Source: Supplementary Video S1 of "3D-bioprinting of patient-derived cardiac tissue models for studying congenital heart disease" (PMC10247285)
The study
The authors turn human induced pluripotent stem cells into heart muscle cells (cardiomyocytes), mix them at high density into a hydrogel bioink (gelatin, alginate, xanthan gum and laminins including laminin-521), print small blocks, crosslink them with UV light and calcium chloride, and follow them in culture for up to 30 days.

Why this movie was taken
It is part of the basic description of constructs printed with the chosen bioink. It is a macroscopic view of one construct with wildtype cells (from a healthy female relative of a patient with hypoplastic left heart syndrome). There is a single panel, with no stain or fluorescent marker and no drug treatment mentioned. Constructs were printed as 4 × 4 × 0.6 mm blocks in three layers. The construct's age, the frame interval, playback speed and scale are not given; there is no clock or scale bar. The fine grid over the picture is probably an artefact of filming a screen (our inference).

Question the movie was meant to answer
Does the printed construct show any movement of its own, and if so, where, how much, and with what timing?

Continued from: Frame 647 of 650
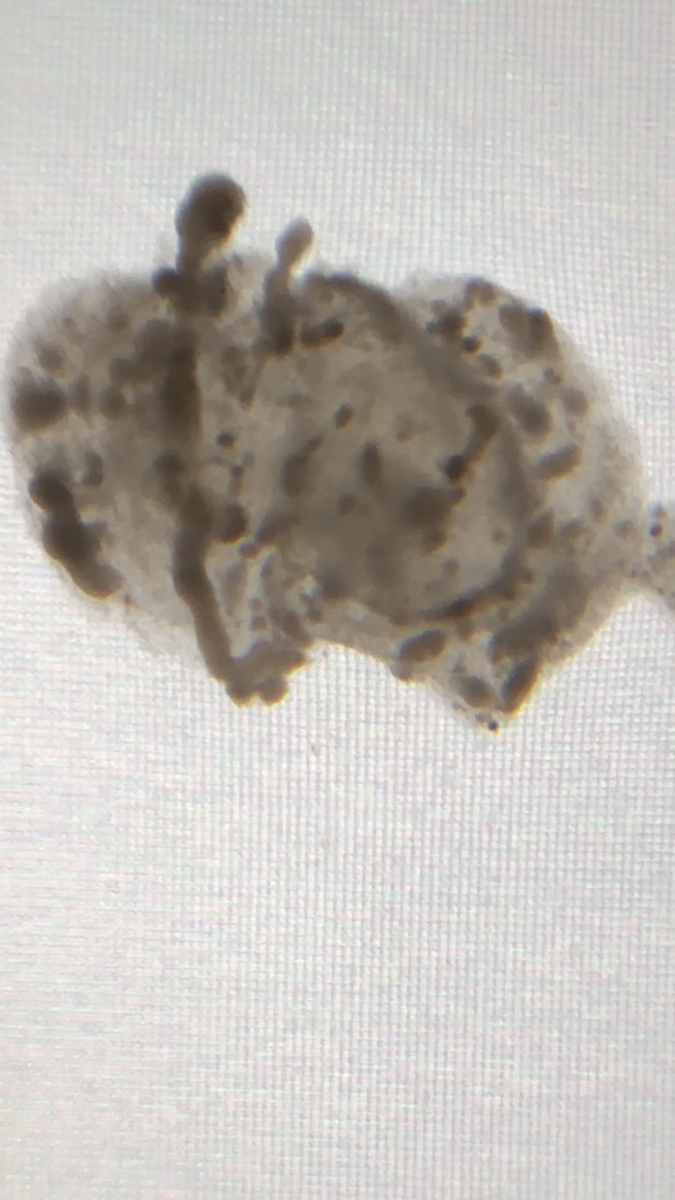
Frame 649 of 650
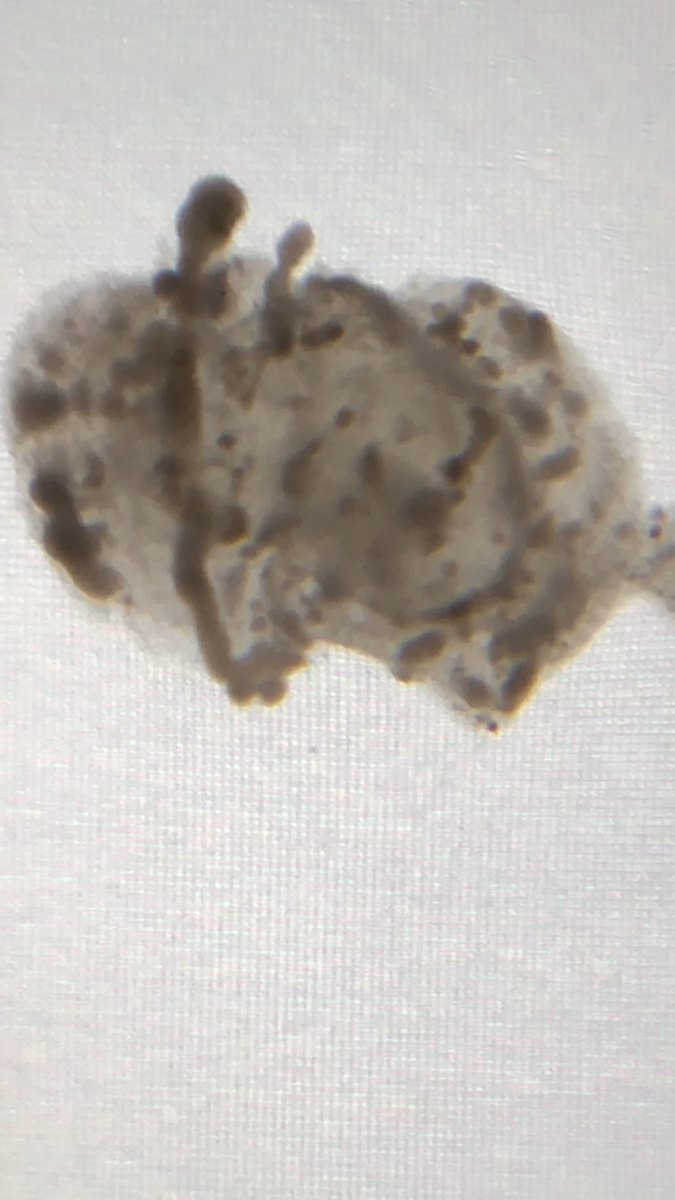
The tissue around the knobs shows no sixth contraction before the movie ends. The small knob sits slightly lower than before, but the large knob, the clumps around it and the tissue past the curved cord drop by nearly the same amount, and so does a fixed mark outside the construct. The picture itself shifts and sharpens here, so the dip is not evidence of shortening. The small knob has not leaned toward the curved cord, as it did at every earlier onset.

The pointed corner may be the exception. It had begun to draw in on its inner tissue just before this shift, as it did at the starts of its earlier contractions, and remains closer now, although the uneven shift makes the final amount unreliable.

The firm answer is five complete, spontaneous-looking contractions around the knobs and seven smaller movements of the opposite margin on a different schedule. The absence of a sixth knob beat does not mean arrest: the interval since the fifth onset is about as long as the later cycles and shorter than the first two. The absolute rate and the cells' electrical coupling remain unknown.

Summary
The construct holds human iPSC-derived cardiomyocytes in soft gel, where dense cords and clumps, probably cell aggregates, sit in paler matrix. In such cells generally, a spontaneous action potential releases calcium, sarcomeres shorten, and calcium removal lets them relax; none of these signals is visible here. The construct beats in several regions that do not share one rhythm. Tissue around two stalked knobs made five complete cycles, starting near frames 23, 177, 303, 415 and 535: the knobs leaned toward the curved marginal cord, slowed or held, then recoiled. Spacing fell from 154 to 126 frames, then stayed at 112 and 120. The opposite margin moved toward the narrow strand seven times, peaking near frames 30, 131, 219, 331, 425, 525 and 600, often while the knobs rested. Its pointed corner shortened separately, starting near frames 59, 199, 333 and 491, and probably again near 641. The long cord's lower end shortened after every knob beat, reaching its limit about 10–24 frames after the large knob. No sixth knob beat is seen; the dip in frame 649 is a shift of the whole picture.

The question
Yes, the construct moves repeatedly, probably by its own beating. Movement is largest at the small knob, whose tip travels about 0.7 of its own width at peak; the large knob moves about 0.3 of its width. Elsewhere movement is smaller but real: the margin beyond the large knob lifts by about a quarter of the small knob's width, and the tissue past the curved cord and the opposite margin each shift by about a sixth. Part of each knob beat is a pivot and a shift of the whole construct toward the strand. Frames 1, 181, 199 and 215 show the knobs at rest, early contraction, peak and recoil; frames 105, 131 and 165 show the opposite margin beating alone. Place and order are answered clearly, but amount and timing only partly: without scale or frame interval, absolute displacement and beats per minute are unknown. Force, electrical coupling and cell-by-cell activity cannot be judged.

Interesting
1. Seven beats of one region against five of another suggest at least two pacemaking clusters poorly coupled across the gel. The opposite margin's movement could instead be a pull through the strand from tissue out of view; I cannot exclude this. Calcium imaging of the whole construct and the strand, connexin-43 staining, and beating before and after cutting the strand would decide.

2. The small knob usually moves first and, in beats three to five, straightens first; the long cord's lower part is stretched slightly and then shortens last. This could be excitation spreading, or differences in load, stalk thickness and drag. Calcium or voltage imaging, repeated with contraction blocked by blebbistatin, would separate electrical from mechanical delay.

3. Stalked knobs project beyond the gel. Cell aggregates may have bulged out or been left exposed by gel loss, then acted as natural force indicators. That they report nearby motion is fairly certain; their origin and cell content are not. Because they amplify motion so strongly, they can hide weaker beating elsewhere. Daily imaging after printing and staining for troponin T, laminin and nuclei would test their origin.

